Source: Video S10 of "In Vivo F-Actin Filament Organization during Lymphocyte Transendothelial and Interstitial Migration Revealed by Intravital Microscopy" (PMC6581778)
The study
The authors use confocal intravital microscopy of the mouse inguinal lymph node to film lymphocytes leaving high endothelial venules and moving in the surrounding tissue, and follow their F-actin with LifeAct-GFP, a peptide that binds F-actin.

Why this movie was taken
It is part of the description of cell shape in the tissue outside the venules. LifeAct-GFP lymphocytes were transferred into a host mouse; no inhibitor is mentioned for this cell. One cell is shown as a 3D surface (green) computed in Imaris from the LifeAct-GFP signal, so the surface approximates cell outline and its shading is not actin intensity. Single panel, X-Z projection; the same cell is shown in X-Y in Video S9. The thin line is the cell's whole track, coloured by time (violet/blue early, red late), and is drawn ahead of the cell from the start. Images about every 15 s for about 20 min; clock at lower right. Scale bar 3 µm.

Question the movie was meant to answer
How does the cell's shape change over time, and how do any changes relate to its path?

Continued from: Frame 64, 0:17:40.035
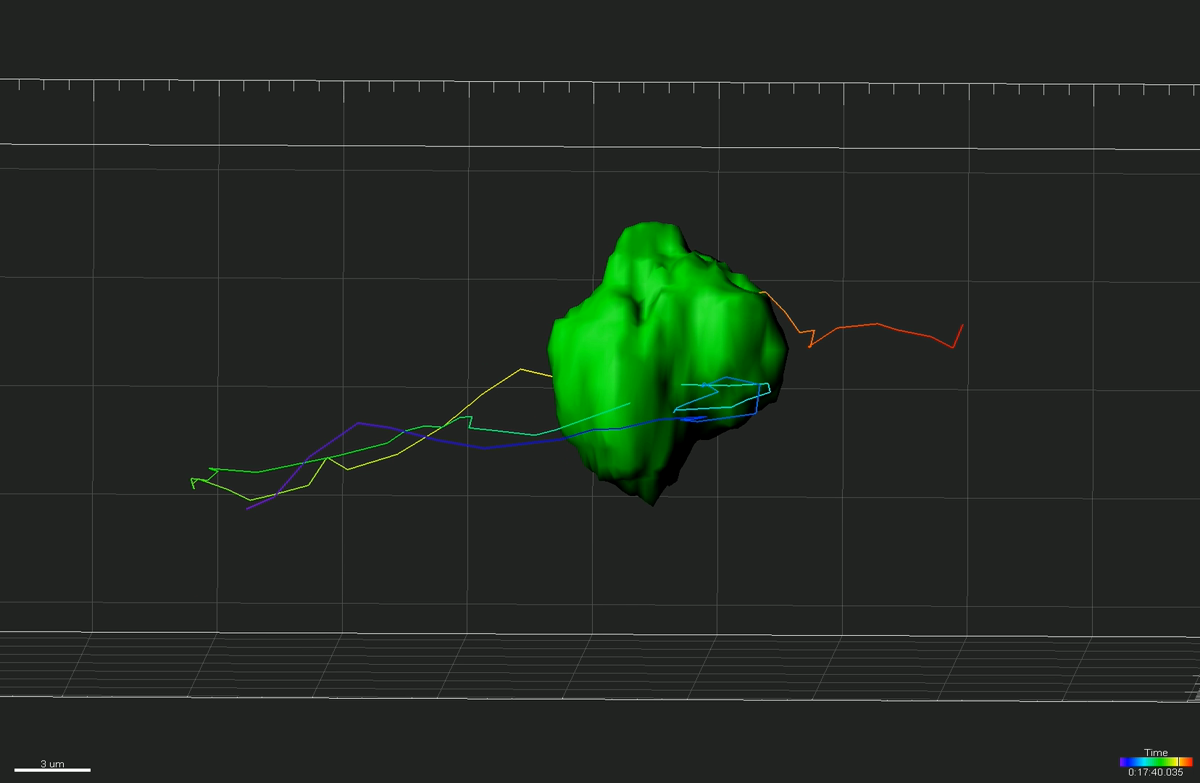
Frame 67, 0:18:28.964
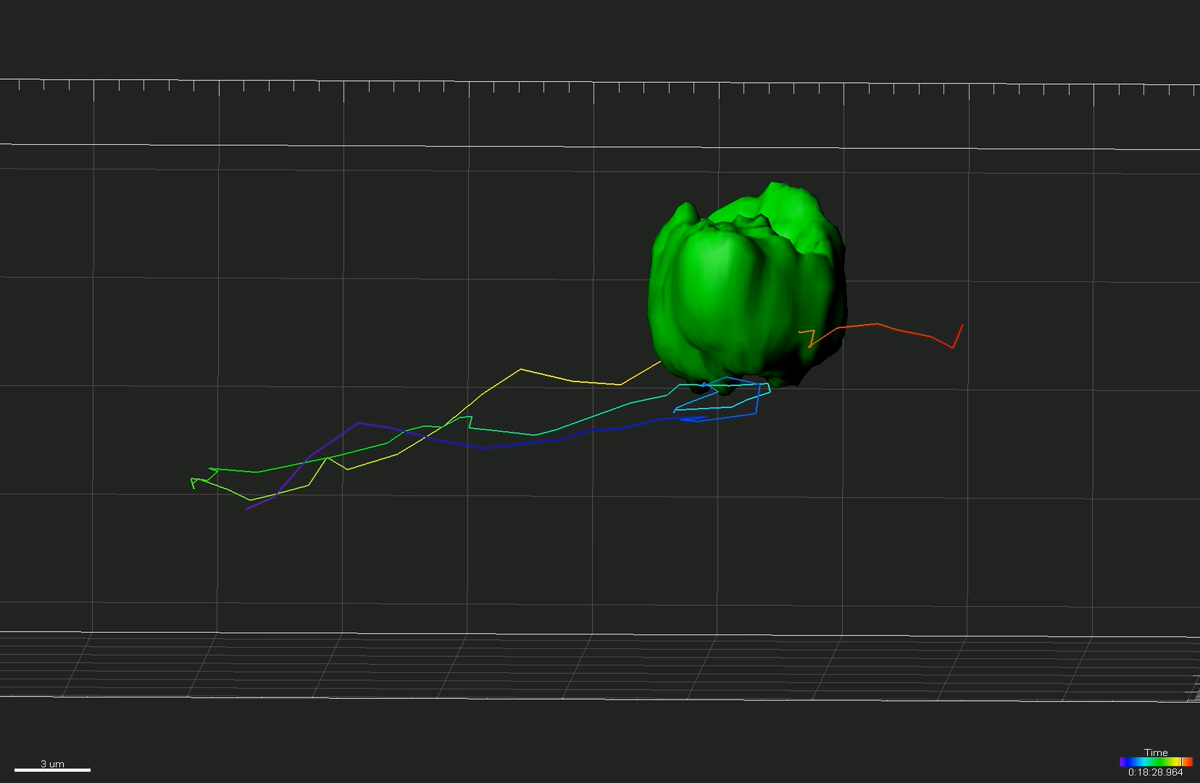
The lymphocyte slows its forward run, rounds up and climbs away from the deep side, so this turn comes with compaction rather than stretching. The rear gains about 1.3 µm per 16 s while the front gains only 0.5–1 µm, shortening the cell from 9.5 to 8 µm. Its deep tip and upper knob first draw in together, cutting depth from about 11 to 9 µm. The deep margin then lifts another 2.5 µm as the upper side rises about 1 µm per step, carrying the centre roughly 3 µm upward in total.

Contractility is probably gathering in the trailing and deep cortex while protrusion shifts to the upper side. The earlier slant therefore did precede the climb, though the knob itself subsided first. By the end, raised walls surround a hollow on the upper side. It could be a cortex moulded around an unlabelled neighbour or ruffle-like protrusions, but a LifeAct-poor patch could give a false hollow. Polarity along the path has not reversed.

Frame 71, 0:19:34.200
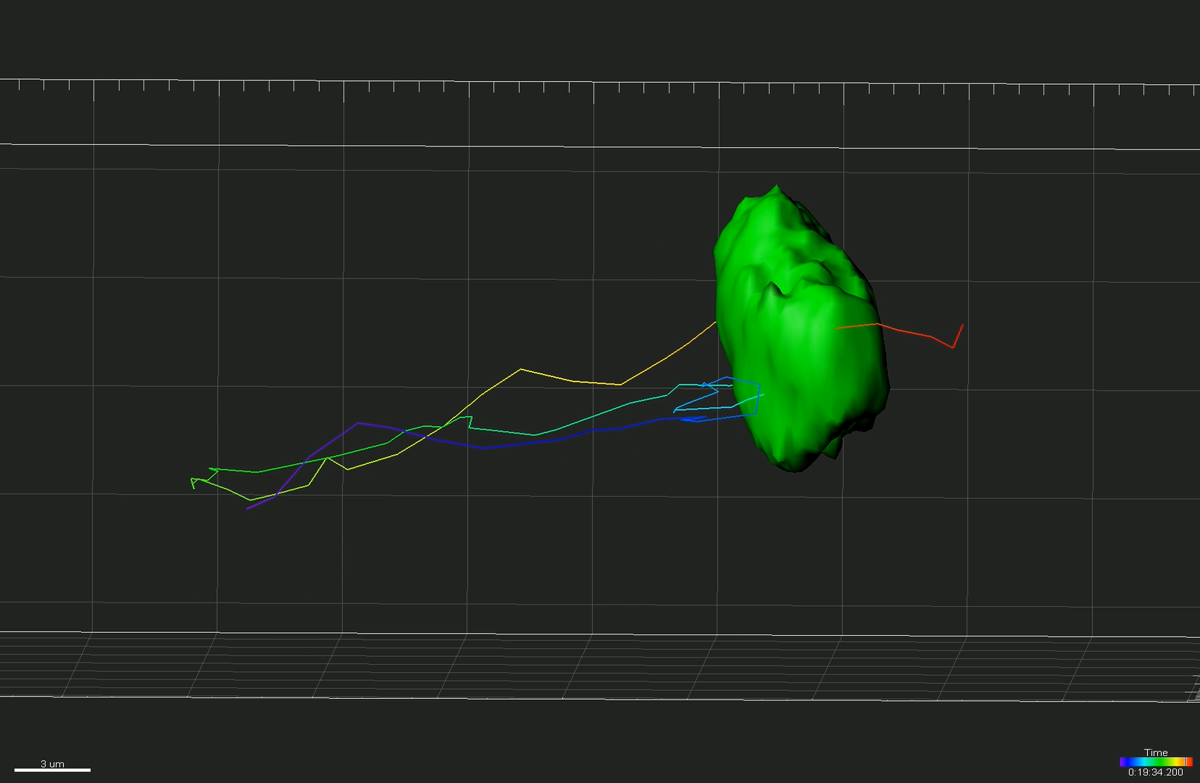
The lymphocyte turns along the viewing axis, so it seems to stall on its outward path and spread across it. In the X–Y view of the same cell its centre moves about 3 µm sideways, more than half of that in the last 16 s, and the body points obliquely into this new heading. Its rear first slips back about 0.6 µm, then draws in by roughly 1 µm per 16 s, while the front gains under 2 µm over the whole interval. The cell shortens to 7 µm along its former path, where its centre averages only about 2 µm/min; along its full track it still makes about 4.5 µm/min. A lobe meanwhile pushes toward the deep side beneath the leading half, and by 19:17 the cell is about 12 µm deep.

Contractility at the rear is probably squeezing contents into the new heading and the deep side while protrusion shifts to one flank, though an obstacle ahead could also flatten and deflect the cell. The hollow on the upper side disappears as the deep lobe fills out. The leading half's upper side then slopes down, tilting the cell toward the deep side.

The withdrawal of the deep margin seen earlier was therefore transient. This tall, short shape resembles the one before the cell turned back at the far end of its return run. Here it accompanies a sideways turn, so it may mark a change of heading without setting which one.

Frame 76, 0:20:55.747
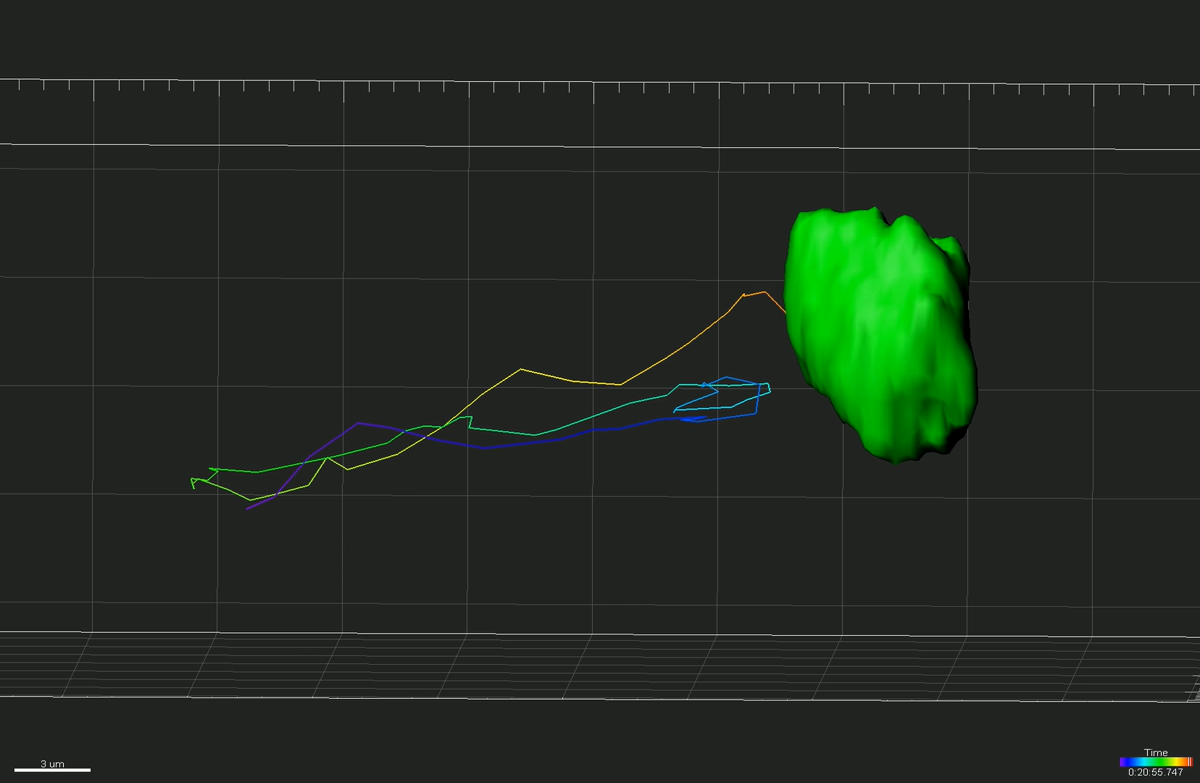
The lymphocyte continues its sideways run, tests and abandons a side protrusion, then heads obliquely outward. After both ends creep forward by under 1 µm, a blunt lobe near the deep side pushes inward about 1.5 µm, while the outward edge slips back about 0.7 µm and the whole cell shifts roughly 1 µm deeper. This looks like an attempt to reverse, but in the X–Y view of the same cell the lobe juts from the flank, nearly at right angles to the heading. The centre meanwhile keeps moving along the viewing axis, by about 5 µm over the whole interval, even during the 16 s when the outline here holds almost still. The lobe probably reflects a competing actin-driven front, though cortex squeezed through a gap between neighbours could look similar.

The main front wins. The lobe is gone by 20:39 as both ends jump about 2 µm in 16 s, with a distinct lobe now leading. The front gains nearly 2 µm more and the rear about 1 µm, at roughly 6 µm/min here and 8 µm/min including sideways movement. The lobes merge into a broad body about 7.5 µm long in this projection, slanted with its front toward the deep side. Front-rear polarity was therefore held, and the tall, short shape went with turning sideways rather than with a reversal.

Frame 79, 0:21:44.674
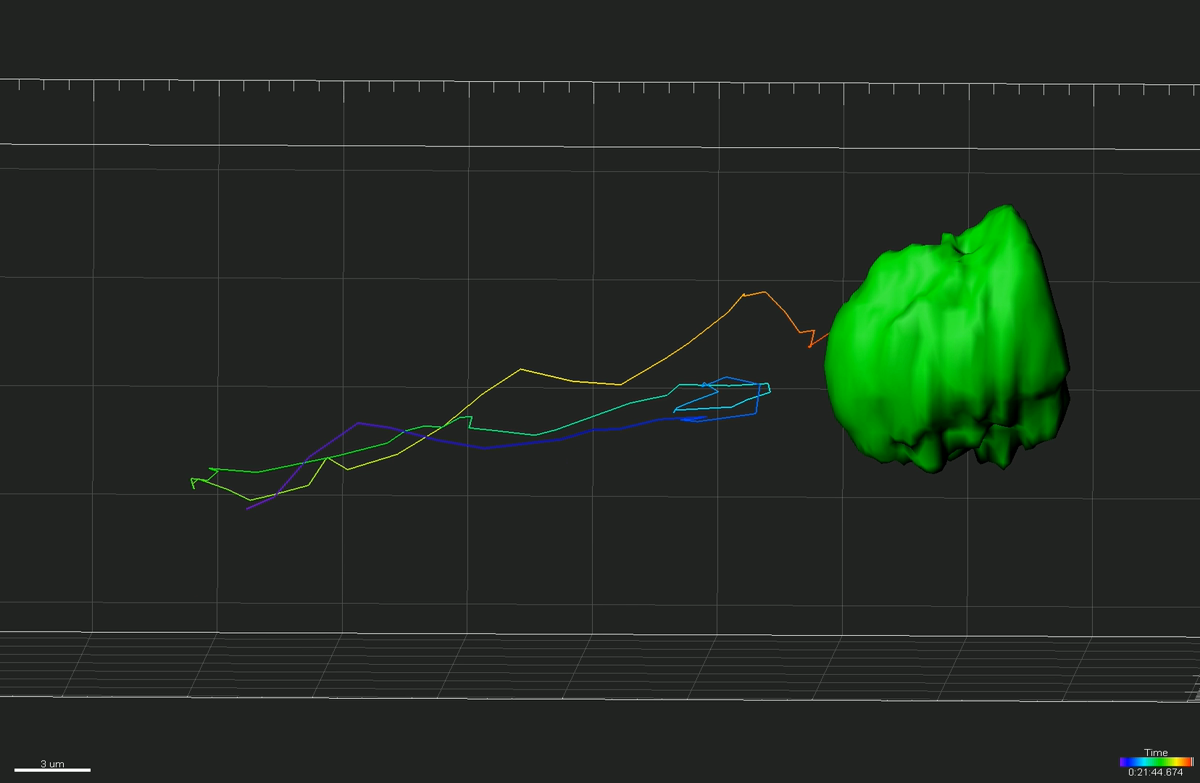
The lymphocyte swings its heading fully outward and stretches more than it travels, as in the extension half of its earlier cycles. Its front gains about 2.4 µm in the first 16 s while the rear follows by only 0.4 µm, lengthening the cell from 7.5 to 9.5 µm. The front then slows to under 1 µm per step and the rear still creeps at about 0.5 µm, with no retraction jump. The centre averages roughly 3 µm/min here, and about 4 µm/min with its fading sideways movement, so rear contraction or adhesion release probably lags the actin-driven front. In the X–Y view of the same cell it becomes slender, about 9 µm long and 5 µm wide, with a tapered leading end, so the stretch is real and not only the cell turning side-on.

The cell's slant also reverses. The leading half's upper side rises by about 2 µm to a peak as the trailing half's upper side draws in by a similar amount. Midway, a rounded lobe bulges from the trailing half's near face, then disappears or merges. It may be a losing side protrusion, or contents squeezed around an unlabelled neighbour. The earlier inward lobe does not return, as expected of a side protrusion that lost.

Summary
A transferred lymphocyte crawls in an amoeboid way through lymph node tissue. Actin-driven protrusion probably extends its front, and actomyosin contraction or adhesion release brings up its rear. The surface shows only the resulting outline, and this X–Z projection hides movement along the viewing axis, which the X–Y view of the same cell reveals.

The cell ran outward at 5–7 µm/min until about 3:00, often stretching before its rear jumped forward. It then turned sideways for almost 6 µm along the viewing axis, stopped by about 5:10, reversed along that axis by 6:15 and curved outward again by 7:20. A tight U-turn from about 7:40 to 8:25 became a return run, with a slower, sideways-swinging phase around 10:00–11:25.

The cell drew in to 6.5 µm long by 13:35 and turned outward again by 14:57. It then ran at up to about 8 µm/min, climbed away from the deep side by 18:29 and turned sideways until about 20:30, putting out one side lobe that failed. It was stretching outward again at 21:44, about 26 µm net from its position in the first frame.

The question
The movie answers partly. Shape changed continually: length in this projection ranged from about 6.5 to 13 µm, and lobes, clefts and slants usually lasted under a minute. Advance often coupled front extension to later rear retraction (2:10, 9:14, 12:14), with a narrow tail in X–Y before two of the jumps. Turns began with a new lobe, often on the flank of the front, and passed through forked or lobed shapes (4:54, 7:53, 14:24). Much apparent compaction was a cell seen end-on: at 6:15 it looked 7 µm long here but was 11 µm along its heading. Real compaction did precede the turn after 13:35, but not the U-turn, and it also occurred without a reversal (by 11:25), so it is neither necessary nor sufficient. Slant changed together with climbing (16:35, 17:07), rather than clearly predicting it. One cell, coarse sampling and axial blur prevent causal conclusions.

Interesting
First, the cell seems to choose direction by letting lobes compete. Its front was forked during the pause at 8:25–8:42 and one branch was then lost; side lobes at 13:19 and 20:07 were withdrawn. In neutrophil-like cells, RhoA and myosin II keep a strongly polarised rear from becoming a front, and polarised cells often steer in U-turns instead (PMC8595366). Something similar may act here. I am moderately sure of the pattern, though it rests on few events. Imaging a myosin or RhoA-activity reporter with LifeAct, with and without ROCK inhibition, would test this.

Second, the return path stayed within about 3 µm of the outward one until the cell passed its start, so a stromal track or local passage could guide it. The last outward run lay several micrometres to one side, however, and the two outermost points of the loop, which coincide here, are about 5 µm apart in depth of view. Reuse of a track is therefore only a guess. Labelling fibroblastic reticular and dendritic cells would test it.

Third, one cleft stayed nearly fixed while the cell passed (2:10) and was also a waist in X–Y, whereas another seemed to travel with the cell (9:47). Tissue gaps and cortical constrictions may both shape the cell. My confidence is low, because surface thresholding can create grooves. Membrane and matrix labels, with faster imaging, would separate these.

